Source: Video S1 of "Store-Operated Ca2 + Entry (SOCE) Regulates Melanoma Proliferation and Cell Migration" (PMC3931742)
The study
The authors work with human melanoma cell lines and ask what store-operated calcium entry (calcium entering from outside after the endoplasmic reticulum store is emptied) does in these cells. They use shRNA against two of its components, STIM1 and Orai1, and a drug inhibitor, and test proliferation, migration and signalling.

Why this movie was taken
It is the control of a set of three time-lapse recordings of SK-Mel-2 cells (human metastatic melanoma) in culture: scramble control shRNA (this movie), STIM1 shRNA and Orai1 shRNA, delivered by lentivirus. It is a single greyscale transmitted-light view with no fluorescent marker described. Coloured ovals are drawn around ten cells in the first frame; the paper does not explain them, but ten cells were analysed for distance moved. The methods say frames were digitized at 15-min intervals; whether this file keeps that spacing, and its total duration, are not stated. Many file frames are repeats. No clock or scale bar is visible.

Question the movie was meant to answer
How, and how far, do individual control melanoma cells move over time, as a reference for the knockdown recordings?

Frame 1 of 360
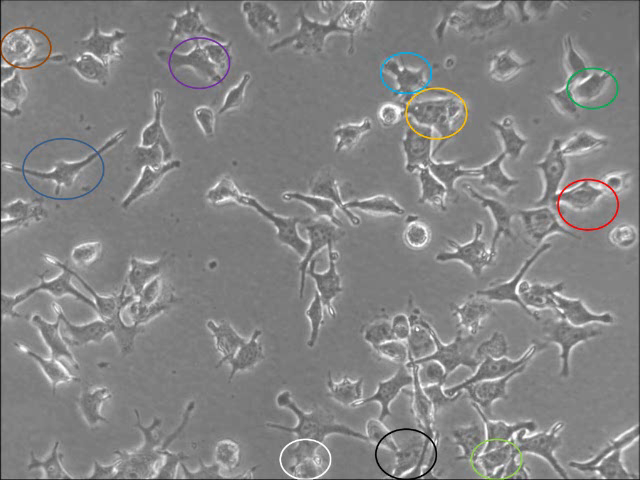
These are human metastatic melanoma cells (SK-Mel-2) crawling on a flat culture surface, each acting largely on its own, as neural crest-derived cells often do. In cells of this type, actin polymerization pushes the front out, integrin adhesions grip the substrate, and myosin contraction pulls the rear free. Calcium helps to time adhesion turnover and contraction. When the endoplasmic reticulum store empties, STIM1 in its membrane senses the loss and opens Orai1 channels in the plasma membrane. The scramble shRNA should leave that route intact, so these cells set the reference for how far melanoma cells travel before either protein is depleted.

The culture is sparse enough to leave open ground for movement, and most cells are well attached. Some are bipolar, with long thin processes reaching out from a compact body; others are multipolar or broadly spread, and several touch in loose chains and clusters without forming a sheet. This variety suggests that cells are at different stages of extending and retracting, though one frame cannot show direction or speed. A few round cells with bright phase halos are weakly spread; they could be in mitosis, newly attaching or dying, and only their later behaviour can separate these.

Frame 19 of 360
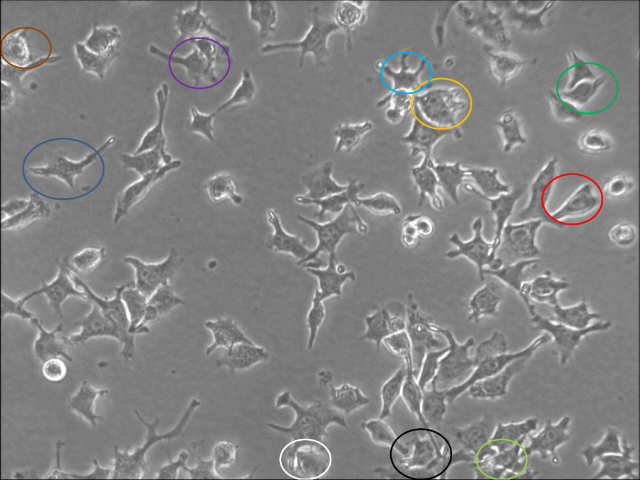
The cells are remodelling their shape much faster than they travel, with most bodies displaced by less than a cell length. The bipolar cell at the left has shortened both processes while its body stays put, so retraction here brings no net advance. In the centre, a long process that linked two cells has gone, leaving both compact and apart. Probably adhesions at the tips let go and myosin contraction pulled the processes in. One tracked cell at the right has shifted modestly and drawn out a straight extension toward its neighbours.

Round cells are also changing. A spread cell at the lower left has become a bright sphere, as cells entering mitosis do, though detachment or death could look similar. The round cell near the centre has split into bright lobes; their number and unequal size leave division and apoptotic blebbing both possible. Respreading daughters would favour division. Calcium signalling itself is not visible, so none of this can be assigned to store-operated entry.

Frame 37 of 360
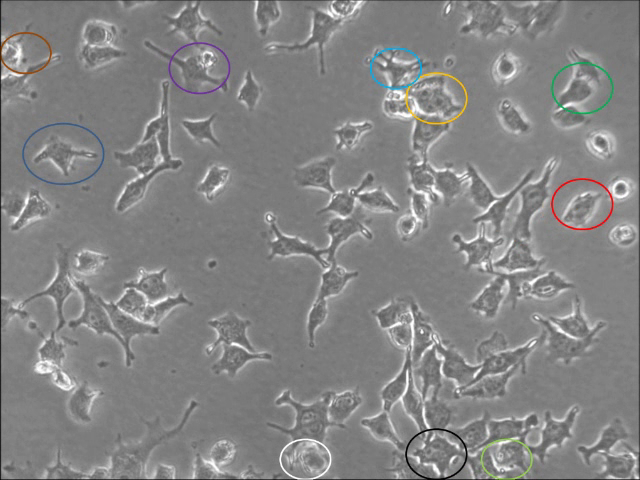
The melanoma cells are dividing as well as crawling. The bright sphere at the lower left has become two bright bodies lying side by side, which makes mitosis the best reading of its earlier rounding. Near the centre, the lobed cell has resolved into two: one stays round while its partner flattens and elongates against the neighbouring chain. Regained adhesion favours division over apoptotic blebbing. At the upper right, a spread cell has now rounded up, perhaps to divide next.

Migration stays slow and stepwise. The tracked cell at the right has withdrawn its straight extension and become a compact oval, with its body slightly farther from those neighbours. That extension, which I read as reaching toward them, was probably a trailing tail: its adhesions let go and contraction drew it in. The tracked cell at the left keeps reshaping its processes almost in place, while one at the lower edge has shifted a fraction of a cell length. Such uneven, undirected steps suggest that protrusion rarely becomes sustained polarity here.

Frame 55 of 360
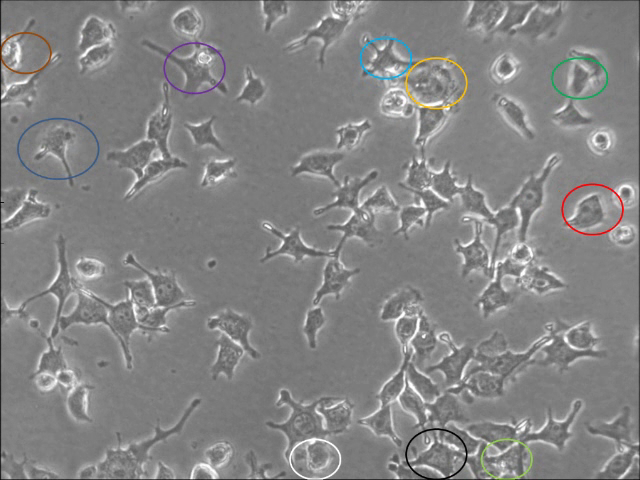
Several cells have now become front-rear polarized, and this turns shape change into slow net movement. The tracked cell at the right has gone from a compact oval to a broad, thin front with a narrow tail on the side of its former neighbours, and it has moved farther from them, which supports the trailing-tail reading. The tracked cell at the left has traded several processes for a fan and one thin tail, with only a small shift toward the fan. Probably actin-driven protrusion has become confined to one side while contraction draws in the rest. At the upper right, a tracked cell has pulled clear of the cell it overlapped.

Near the centre, the sister that had stayed round has flattened and grown processes, so division now looks secure. Two more spread cells have rounded up, one at the top edge and one in the right-hand cluster, probably entering mitosis. The lower-left pair remains round, so respreading takes different times. The round cells at the upper right have not divided, leaving their state open.

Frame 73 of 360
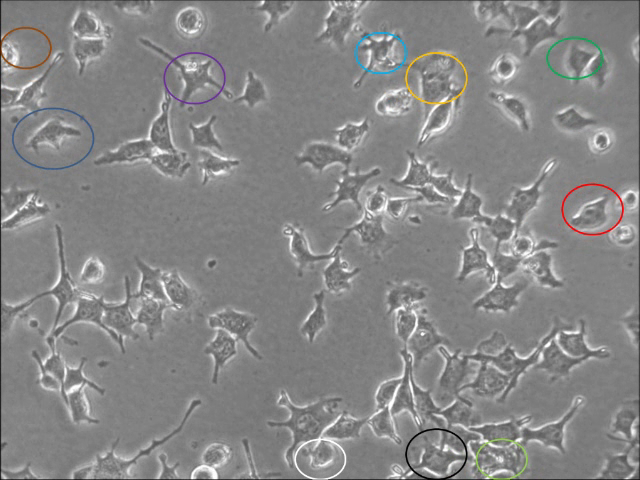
Front-rear polarity proves short-lived in these cells. The tracked cell at the right pulled in its narrow tail to become a broad triangle, then narrowed into a slanted spindle, with little further advance. The tracked cell at the left kept its tail for most of the interval, then lost it and shifted slightly toward its former fan, consistent with rear release followed by contraction. It now lies elongated across its old axis, so its next direction is open. Near the centre, a cell still joined to a neighbour drew in its opposite process and moved its body toward that contact; probably the surviving adhesion served as the anchor. I overstated the polarity earlier: it gives single short steps, not yet sustained travel.

The lower-left round pair has flattened and grown processes, confirming division. The rounded cells at the top edge and in the right-hand cluster remain undivided, so mitosis there is unproven. Another central cell has rounded up against its neighbour, with its fate still unclear.

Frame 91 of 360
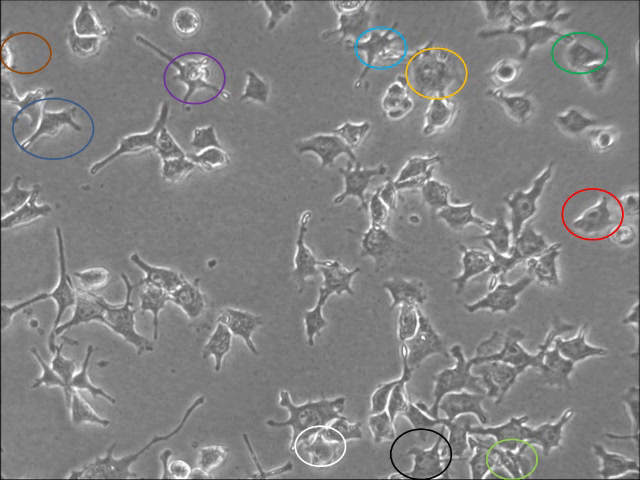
Contacts now shape cell movement as much as each cell's own polarity does. In the centre, the melanoma cells have drawn in side processes while staying joined, turning a clump into a thin arc around open ground. Just below, a formerly separate cell is now linked to its neighbour, completing a chain of three. Tension between adherent cells probably keeps them aligned. Below a broad, flat tracked cell, a spindle has lost its long tail and become compact with little travel, while the flat cell has become more disc-like. The tracked cell at the left has re-extended long processes and shifted slightly; the one at the right has hardly advanced.

The rounded cell in the right-hand cluster appears to have flattened again without clear daughters, so my mitosis reading there is weaker. The central rounded cell has also respread. Beside the flat cell, a bright cell has become lobed; division and blebbing both remain possible. The top-edge round cell is still undivided.

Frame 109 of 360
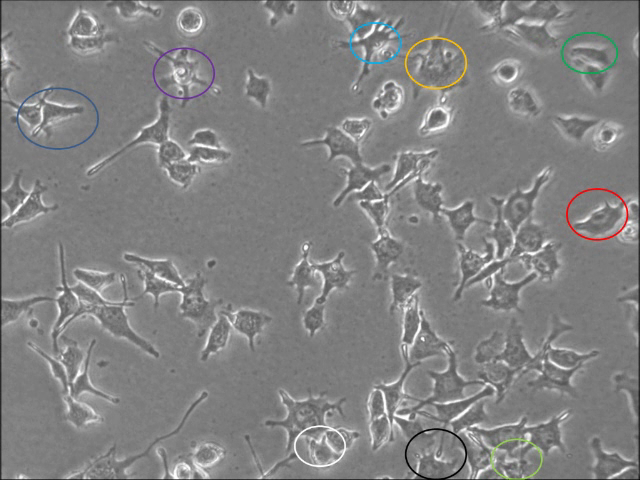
Stored tension, released when an anchor fails, now seems to drive much of the melanoma cells' shape change. In the central chain of three, the uppermost cell held its long upward process for most of the interval, then shortened it abruptly. The lowest cell also became compact, but the links between cells survived. Probably tip adhesions let go while cell contacts held, so contraction tightened the group without carrying it far. At the upper right, one cell likewise lost its thin tail late, after its body had become more compact.

The tracked cell at the left has sharpened into a wedge pointing toward open ground, still touching its neighbour, while the one at the right has elongated and crept a little toward cells at the edge. Both show polarity with little travel.

The lobed cell beside the flat one now carries several unequal lobes, which favours blebbing, perhaps apoptosis, over division. The former spindle below it has rounded and nearly lost contact with the flat cell. The top-edge round cell remains undivided.

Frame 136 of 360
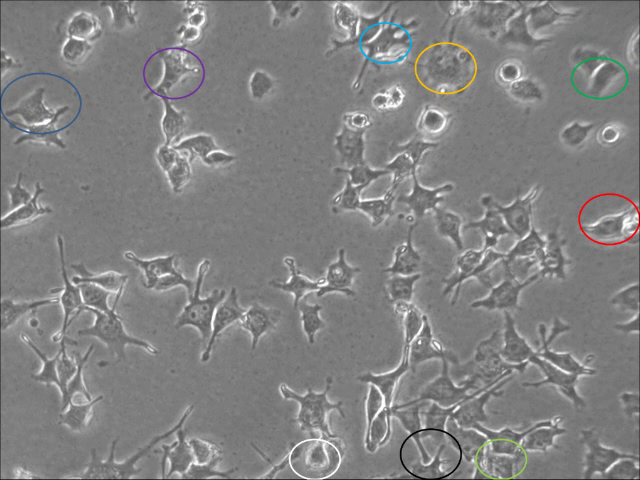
The melanoma cells are changing partners, with contacts breaking and forming as tension shifts. Near the upper left, a cell abruptly lost its long tail into open ground, then stretched between the cluster below and the tracked cell above, as if surviving contacts held while the tail's adhesions failed. The lowest cell in the central chain of three has separated, so those links were less durable than I suggested. Above and to its right, another cell left the thin arc and joined the cell below.

The tracked cell at the left withdrew its wedge late, and its body shifted away from that open ground; polarity there led to no advance. The one at the right has crept to the bright round cells at the edge, leaving a thin tail behind.

The long-rounded top-edge cell first drew out into two dark halves with a waist between them, then became two rounded bodies of similar size, with a further bright body at the edge of view. A constriction between similar halves fits division better than apoptotic blebbing; the extra body could be a neighbour or a third product of an abnormal division, and none has respread yet. The lobed cell beside the flat one has not respread, and the former spindle remains rounded, so weakened adhesion or death is still possible in both.

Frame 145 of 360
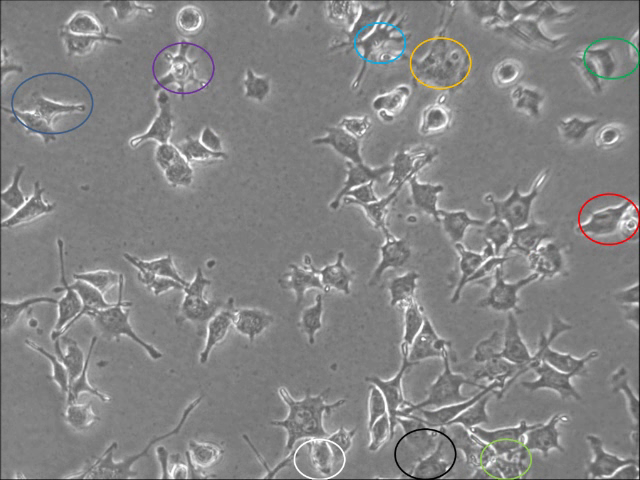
This view adds no new behaviour, because it repeats an earlier image of the culture out of order: every cell, contact and process matches the state soon after the left-hand wedge formed, before the changes described at frame 136. The left-hand tracked cell's arm toward open ground, the restored star shape of the tracked cell below the top edge, the re-parted chains and the single sphere at the top edge are therefore not events. Cells that had rewired their contacts did not all return to their old ones together.

No regrowth of processes, new bridging or recovery of the lobed cell should be inferred here. In particular, the top-edge bodies have not fused back into one sphere, so this view neither supports nor weakens division there, and it gives no reason to think the lobed cell's blebbing is reversible. The cells' true state between frame 136 and the next new image was not shown, and the marked positions here would add false steps, out and back, to any measured path.

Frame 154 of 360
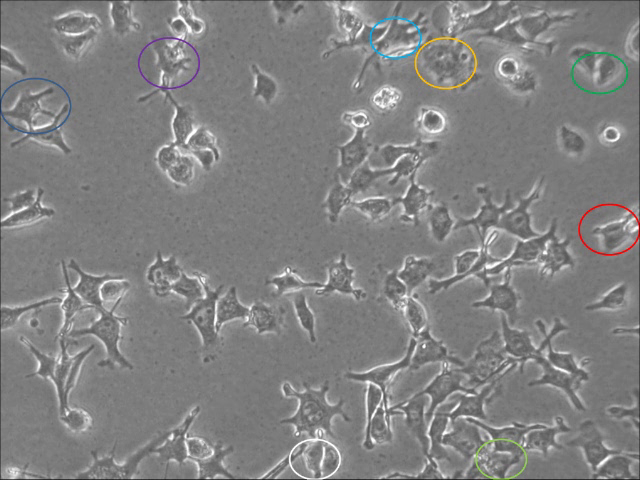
The melanoma cells have redistributed tension among neighbours since frame 136, the last image that shows new behaviour. The central group has closed into a ring around open ground, as its lower cell met the one at its right. The cell between this group and the right-hand cluster has become a compact oval, while a cell from the cluster now reaches toward it. Probably its tip adhesions failed and contraction pulled the body in. Left of the centre, two linked cells have drawn apart, still joined by a thin bridge, and their former third partner has stretched into a free spindle.

The tracked cell at the left has exchanged a broad triangular shape for several arms with only a slight shift, and the one at the right has lost its thin tail, so both again remodelled more than they travelled. One tracked cell at the lower edge is no longer marked.

Beside the flat cell, the lobed cell is now a bright sphere of many small granules, which fits apoptosis. The former spindle remains round. The top-edge bodies are still rounded and bright, two of them similar in size, so division remains likely there but is not secured by respreading.

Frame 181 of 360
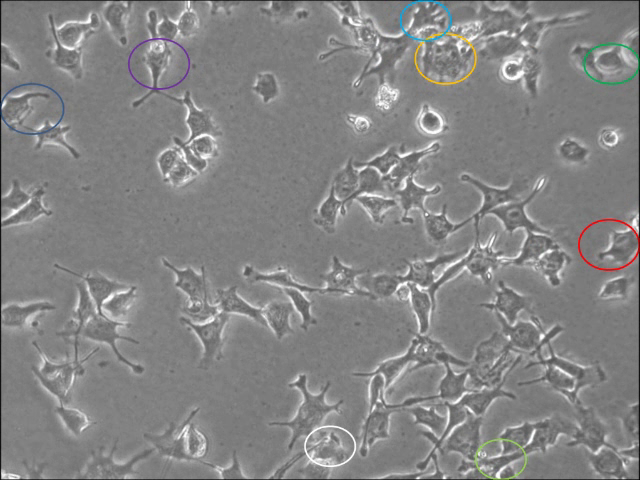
The melanoma cells are linking into longer chains, and each link seems to form when a process touches a neighbour, with little body travel. The arm from the right-hand cluster has reached the compact oval cell, rejoining it to that group. Left of the centre, a free spindle shortened and met the chain beside it, while a chain cell stretched into a long bridge that now helps join the chain to the right-hand network. The central ring kept its open middle, then closed late as its cells bunched together, probably by contraction through surviving contacts.

The tracked cell at the left gave up most of its arms for one curved process, with only a slight shift.

Near the top edge, the bright bodies have dimmed and flattened, which favours division over blebbing, though not every body can be traced. A round lower-left cell has also respread. Beside the flat cell, the granular sphere has shrunk and become ragged, supporting apoptosis; the former spindle stays round.

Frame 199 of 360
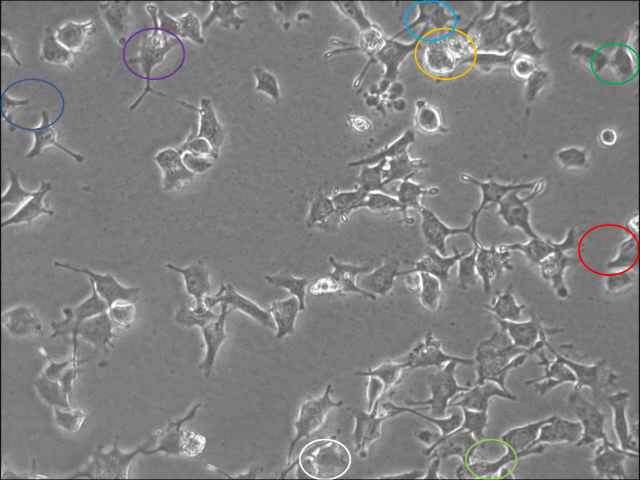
The melanoma cells are losing their longest bridges, and some are now dying. Beside the flat tracked cell, the ragged granular body ballooned early into several smooth, dark spheres, which persist with little further change. This supports apoptosis, probably passing into secondary necrosis as membranes leak and water enters; in other cells, swelling precedes rupture of the dying cell's membrane (PMC10657445). The former spindle nearby remains round without such swelling. Near the lower edge, another round cell kept a fairly smooth outline until late, then turned into a mass of bright granules, probably apoptotic blebbing.

The long bridge left of the centre collapsed early, parting the chain from the right-hand network; a bright granular body took its place and is probably the bridging cell itself, contracted and perhaps dying. In the central group, a cell stretched along the outer margin, then released its far end and shortened into a straight spindle. The compact cell below elongated and kept the group linked to the right-hand cells.

The flat tracked cell has become bright-edged and rounder, losing spread area; entry into mitosis or weakened adhesion could explain this. The tracked cell at the left withdrew its curved process and shifted out toward the edge of view.

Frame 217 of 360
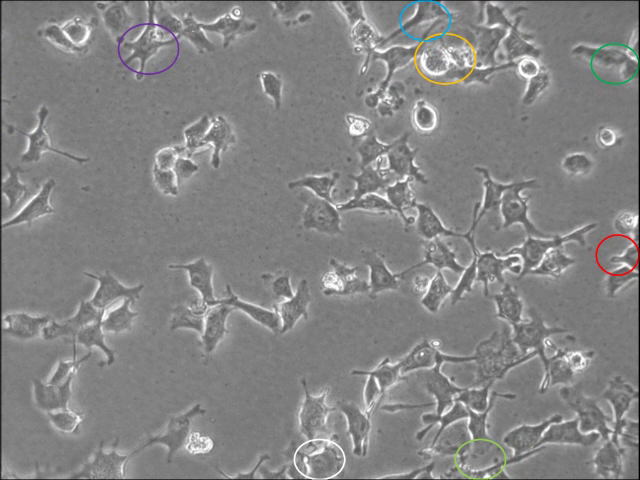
The melanoma cells are mostly trading long extensions for compact contacts, which brings them closer without carrying them far. The straight spindle on the central group's outer margin shortened early and broadened against the cells beneath it. Probably its free tip lost adhesion while cell contacts held, so contraction folded it into the group. At the upper left, a tracked cell lost its long tail more gradually and became star-shaped, with its body shifting slightly away from where the tail had been. The tracked cell at the left has gone out of view, so its remaining path cannot be measured.

At the lower left, a bright-edged round cell has spread in place, and a formerly separate cell has elongated to meet that chain, so rounding there was reversible.

The dead cell's swollen spheres are now fewer and more ragged, as expected if they are rupturing. In the lower-right group, an outer cell has turned bright and granular, probably another blebbing cell. The tracked cell above the dead one remains rounded and undivided, leaving mitosis unproven.

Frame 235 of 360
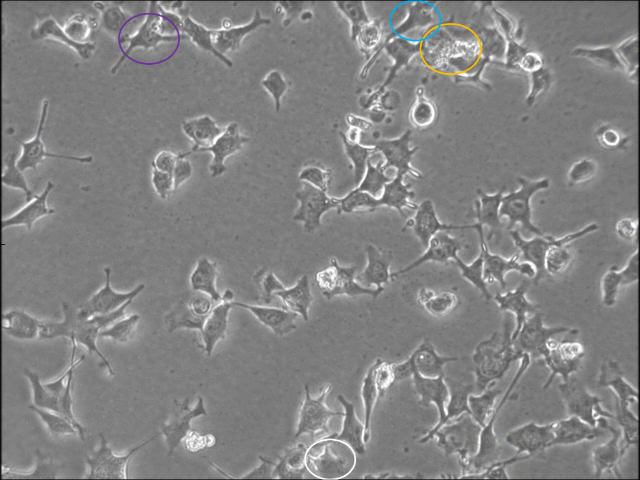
The melanoma cells are now losing adhesion in several places, and each loss redraws the network. In the right-hand network, one cell rounded up early beside its neighbours. Another, beside a small granular body, stayed spread on a thin tether, then late in the interval let go and became a bright, isolated body. A chain cell below also turned bright and granular late. Mitotic rounding and early death both fit, and neither has yet yielded clear daughters.

Elsewhere, links are traded as before: a cell pulled in the arm joining it to a broad, flat cell, while near the lower edge another was drawn into a long, taut spindle. The tracked cell at the upper left drew out a new tail, with only a slight shift.

The formerly flat tracked cell has lost its bright rim and broadened into a granular mass, so its rounding was not clearly mitosis; respreading or breakdown is possible. Tracking has stopped for three cells near the edges, leaving their paths incomplete.

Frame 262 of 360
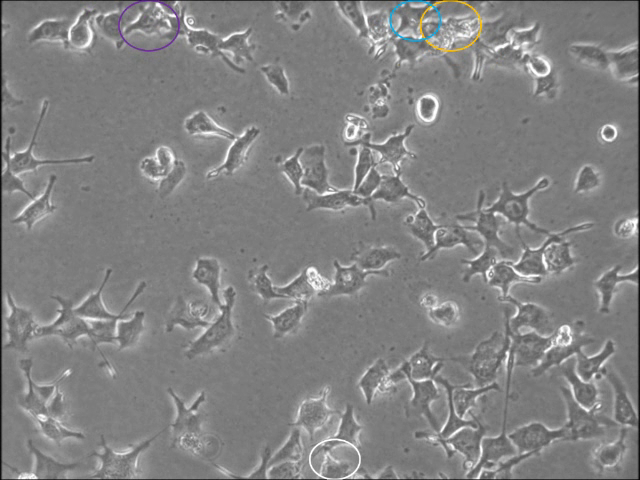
The melanoma cells keep exchanging links through tension and adhesion loss, but one step now resembles true migration. The tracked cell at the upper left has given up its tail and shifted in the opposite direction, still less than a body length, as rear release would predict. The long arm joining the chain left of the right-hand network separated early, then shortened toward its cell body. Meanwhile, a process from the central ring has met that network, so contact is regained elsewhere.

The cell that rounded inside the right-hand network has flattened again without clear daughters, favouring reversible rounding over mitosis. The former spindle lost its small projection early, swelled, then became a compact bright oval; it has not divided, so mitosis and death both remain open.

Near the lower left, a bright granular body abruptly lost its brightness early, while the round bleb on its side swelled into a large, pale balloon; this is probably secondary necrosis, as its membrane failed and water entered. The granular tracked mass still shows no clear fate.

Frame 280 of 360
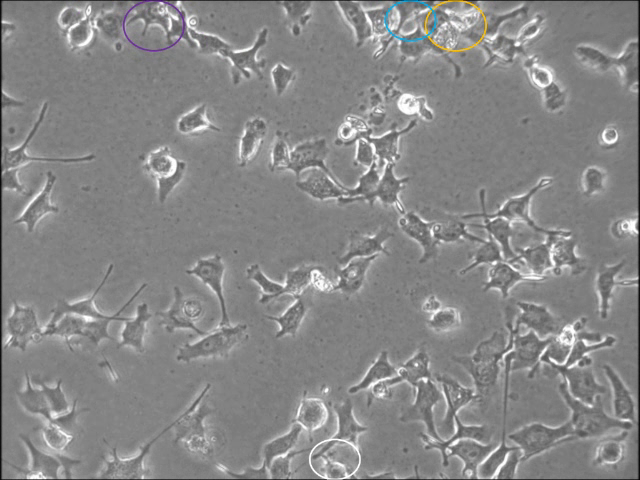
The melanoma cells are again turning tension into shape change, with little travel. In the central ring, a spindle stayed stretched for most of the interval, then released its lower end and shortened abruptly against its upper neighbours; probably that anchor failed while the upper contacts held. Left of this ring, two linked cells parted late and became compact. Below them, one cell held its body in place while a thin tether lengthened to its neighbour, which turned from upright to sideways, so tails can be drawn out by a partner's movement. The upper-left tracked cell grew pointed arms with only a slight shift.

The former spindle, long a bright oval, became two unequal bodies early, and the smaller is now irregular. Late division is possible, but the long rounding, inequality and lack of clear respreading leave blebbing or abnormal division open. Near the lower edge, a star-shaped cell drew in its points and rounded with a bright rim, perhaps entering mitosis.

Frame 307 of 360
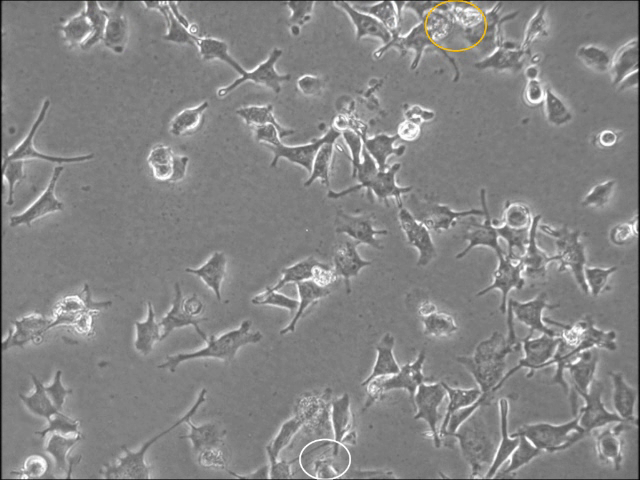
The melanoma cells are pairing sudden releases of tension with renewed loss of adhesion. In the lower-right group, the long, thin tether stayed taut for most of the interval, then vanished, leaving a short upright spindle. The long tail above the broad flat cell also disappeared late, and its cell became a compact triangle. Probably tip adhesions failed and myosin contraction drew each process in.

In the right-hand network, a long-armed cell rounded early into a teardrop with one remaining tail, then into a sphere. This could be mitosis, as no daughters have appeared. In the lower-left chain, cells lost their long arms, and bright, bubbling bodies appeared late, probably apoptotic blebbing.

My suggestion of mitosis near the lower edge now looks weaker, because that cell became ragged and granular. The former spindle's two unequal bodies have not respread, which favours blebbing or failed division.

Tracking of two top-edge cells has stopped, leaving those paths incomplete.

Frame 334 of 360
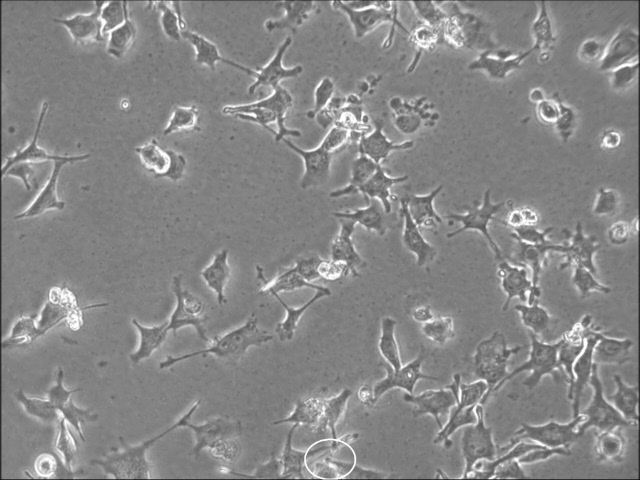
Cell death now accounts for some of the most striking shape changes, while survivors keep re-routing their contacts. The former spindle's two unequal bodies first appeared as one bright, curved body, then late in the interval gave way to dark, smooth spheres, much as the cell beside the flat tracked cell did before. This makes apoptosis passing into secondary necrosis the best reading and late division unlikely. In the right-hand network, the sphere became two elongated bright bodies, then a tight lobed cluster; blebbing seems more likely than the mitosis I suggested, but division is not excluded until something respreads. The bubbling bodies in the lower-left chain have separated into distinct bright globules, consistent with apoptotic fragmentation.

Above that network, a cell lost its long arm early and became compact against its neighbour, probably after tip adhesions failed. Late on, a cell from the upper central group met the star-shaped cell above. One more top-edge cell is no longer tracked, so another path ends before the recording does.

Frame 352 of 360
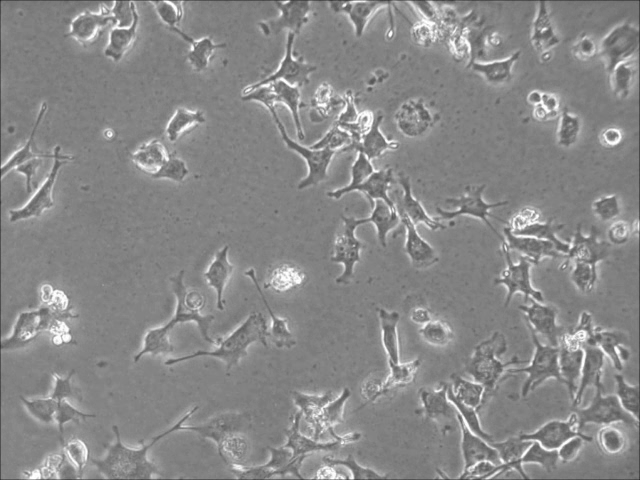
Several melanoma cells are letting go of both neighbours and substrate at nearly the same time, with blebbing as they do. Left of the central group, a long chain cell separated from its neighbour early, gathered into a bright, tapered body, then late became an isolated, granular ball. A smooth oval cell in the upper group and a round lower-left cell also became bright and bubbled late, and a bright body at the upper right split into several globules. Apoptosis is the likeliest reading: contraction pushes out blebs as adhesions fail. The right-hand lobed cluster still has not respread, which strengthens that reading there too. In the upper-centre dead cell, the dark spheres have mostly given way to one swollen, granular body, consistent with secondary necrosis.

Survivors still remodel. An upper-left cell lost its long tail early and became compact, while one nearby rounded briefly, then elongated again, so rounding alone is not death. The last tracking oval has gone.

